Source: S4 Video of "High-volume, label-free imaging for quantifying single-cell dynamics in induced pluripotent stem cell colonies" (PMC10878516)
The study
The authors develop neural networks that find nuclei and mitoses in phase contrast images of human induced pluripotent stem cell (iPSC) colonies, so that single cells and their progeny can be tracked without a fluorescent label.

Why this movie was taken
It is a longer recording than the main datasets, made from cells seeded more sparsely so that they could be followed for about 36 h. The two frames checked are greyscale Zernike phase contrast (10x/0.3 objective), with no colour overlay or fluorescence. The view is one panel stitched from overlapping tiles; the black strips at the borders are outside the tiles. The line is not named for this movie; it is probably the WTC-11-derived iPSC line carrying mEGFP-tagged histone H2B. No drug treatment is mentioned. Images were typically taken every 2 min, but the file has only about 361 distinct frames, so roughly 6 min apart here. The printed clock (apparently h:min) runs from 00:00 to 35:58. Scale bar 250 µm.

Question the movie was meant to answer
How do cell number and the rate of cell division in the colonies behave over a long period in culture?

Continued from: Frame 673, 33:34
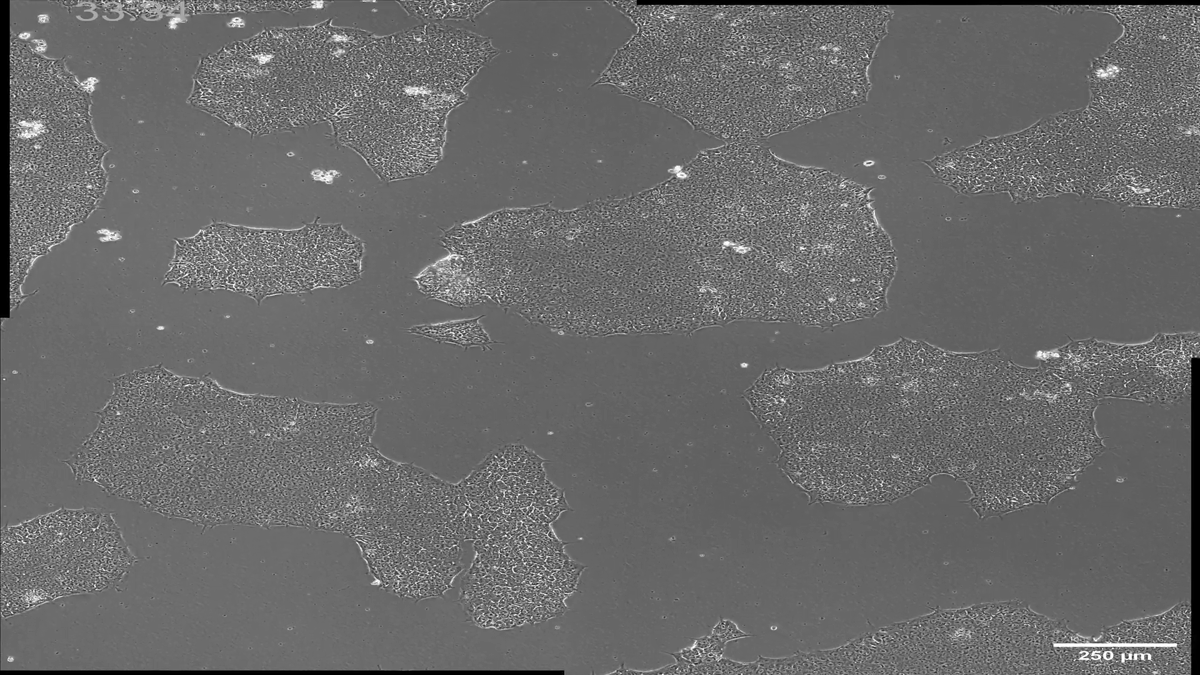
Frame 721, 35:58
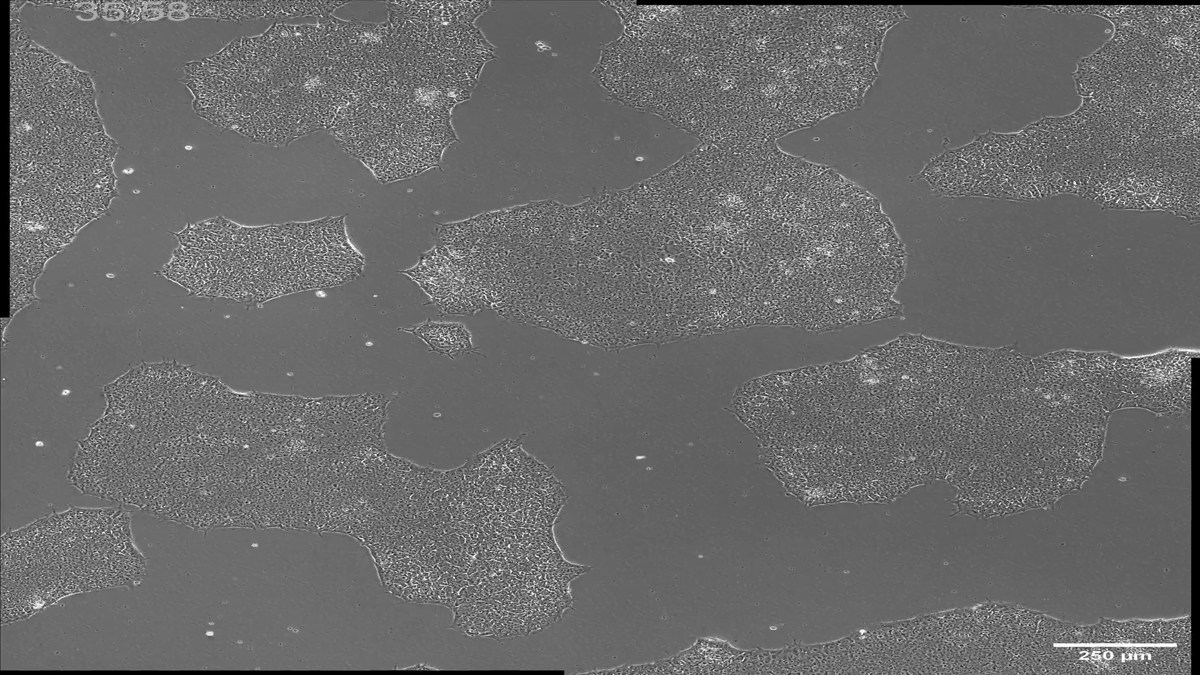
The recent junctions mature into continuous epithelium, and the sheets smooth out. The lower-left cleft narrows progressively and is closed by about 35:36, leaving one sheet, while the neck joining the central sheet to the colony above widens several-fold. New contacts still form: the colony at the lower-left border reaches the lower-left sheet by a corner protrusion from about 35:20. The central sheet's formerly refractile tip is now much flatter, though still brighter than the sheet behind it, so its cells have largely respread. The bottom group is drawn into the sheet below as a low bump, and the lower-right notch becomes shallow. At upper left, the colony joins its neighbours at the top edge around a small enclosed gap.

Tension persists: the isolated left colony pulls its right margin inward between anchored corners by 35:58, and the small group below the central tip draws in from a pointed triangle to a compact shape.

The bright clumps of 33:34 are already gone 6 min later, supporting loose material rather than mitoses. Covered area rises about 9% here, and about 3.5-fold over 36 h, against nearly threefold for one division a day. Area is only a stand-in for cell number; the division rate needs nuclear counts and tracked mitoses.

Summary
Human iPSC colonies behave as cohesive epithelial sheets whose shape balances neighbour adhesion, substrate grip and actomyosin tension, while division presumably adds cells. At 00:00 they are separate, spiky-edged islands. In the first hours many spread, and by 06:06 neighbours are merging. Contacts start as thin bridges; some break, but others widen over hours and smooth into one outline, probably as E-cadherin junctions recruit actin. The V-shaped sheet meets the central colony around 14:18, thins to threads near 15:30, then holds a broad neck by 18:06. Small clusters switch between flat and rounded: one, attached by a thin bridge, rounds up at 28:22–29:28, then largely respreads as the central sheet's tip by 35:58. By the end, a few broad sheets remain with smoother margins. Cells cover about a seventh of the field at 00:00, a fifth at 10:36 and half at 35:58. The movie is displayed stretched about 1.8-fold in width, so colonies look more elongated than they are.

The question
The movie answers this only partly. Cell number almost certainly rises: covered area grows about 3.5-fold in 36 h, and colonies lying wholly inside the field grow as fast as the whole field up to 31:00, so entry from outside is not the main cause. The pace changes. Area gains about a quarter in the first 3 h, too fast for division and best explained by spreading. It then grows about 2% per hour until 15:00 and nearly 4% per hour afterwards, equivalent to doubling in about 18 h. There is no sign of growth arrest as sheets crowd, and their interiors look no sparser late on. In human ES cell colonies, area has been used as a validated stand-in for cell number, giving doubling times of 19–29 h [PMC5339810]. The authors' companion recording, with nuclei tracked, goes from 3983 to 11358 cells in 20 h, a doubling near 13 h, though entering cells and false detections may inflate it. Division rate itself is not answered here: I could not securely identify single mitoses, and loose bright bodies mimic them (31:34, 33:34). The slow phase could be slower division or tighter packing; nuclear and mitosis detection would decide.

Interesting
Rounding is reversible. Small refractile clusters later spread (18:06 to 20:12; 29:28 to 35:58), so brightness is a poor sign of death. I am confident of the reversal, less so of the cause. Myosin or ROCK inhibition, with a viability dye, would test contraction.

Some colonies may approach before touching. The lower-left neighbour's centre moved about 30 µm toward the larger colony between 14:18 and its bridge at about 16:30, while the larger colony's centre stayed put. This could be chance migration, substrate-transmitted force or a chemical cue; my confidence is low. Compare many trajectories with randomised ones, and vary substrate stiffness.

Texture may survive fusion. The free-standing lower colony has stronger contrast than its neighbour at 29:28 (about 1.5 times), and that side of the merged sheet still does at 35:58, but the spacing of the texture is the same on both sides. This suggests a difference in thickness, spreading or focus more than in cell packing, and perhaps limited mixing. My confidence is good for the difference, low for its meaning. Mix differently labelled colonies, count nuclei, and stain for OCT4 and differentiation markers.

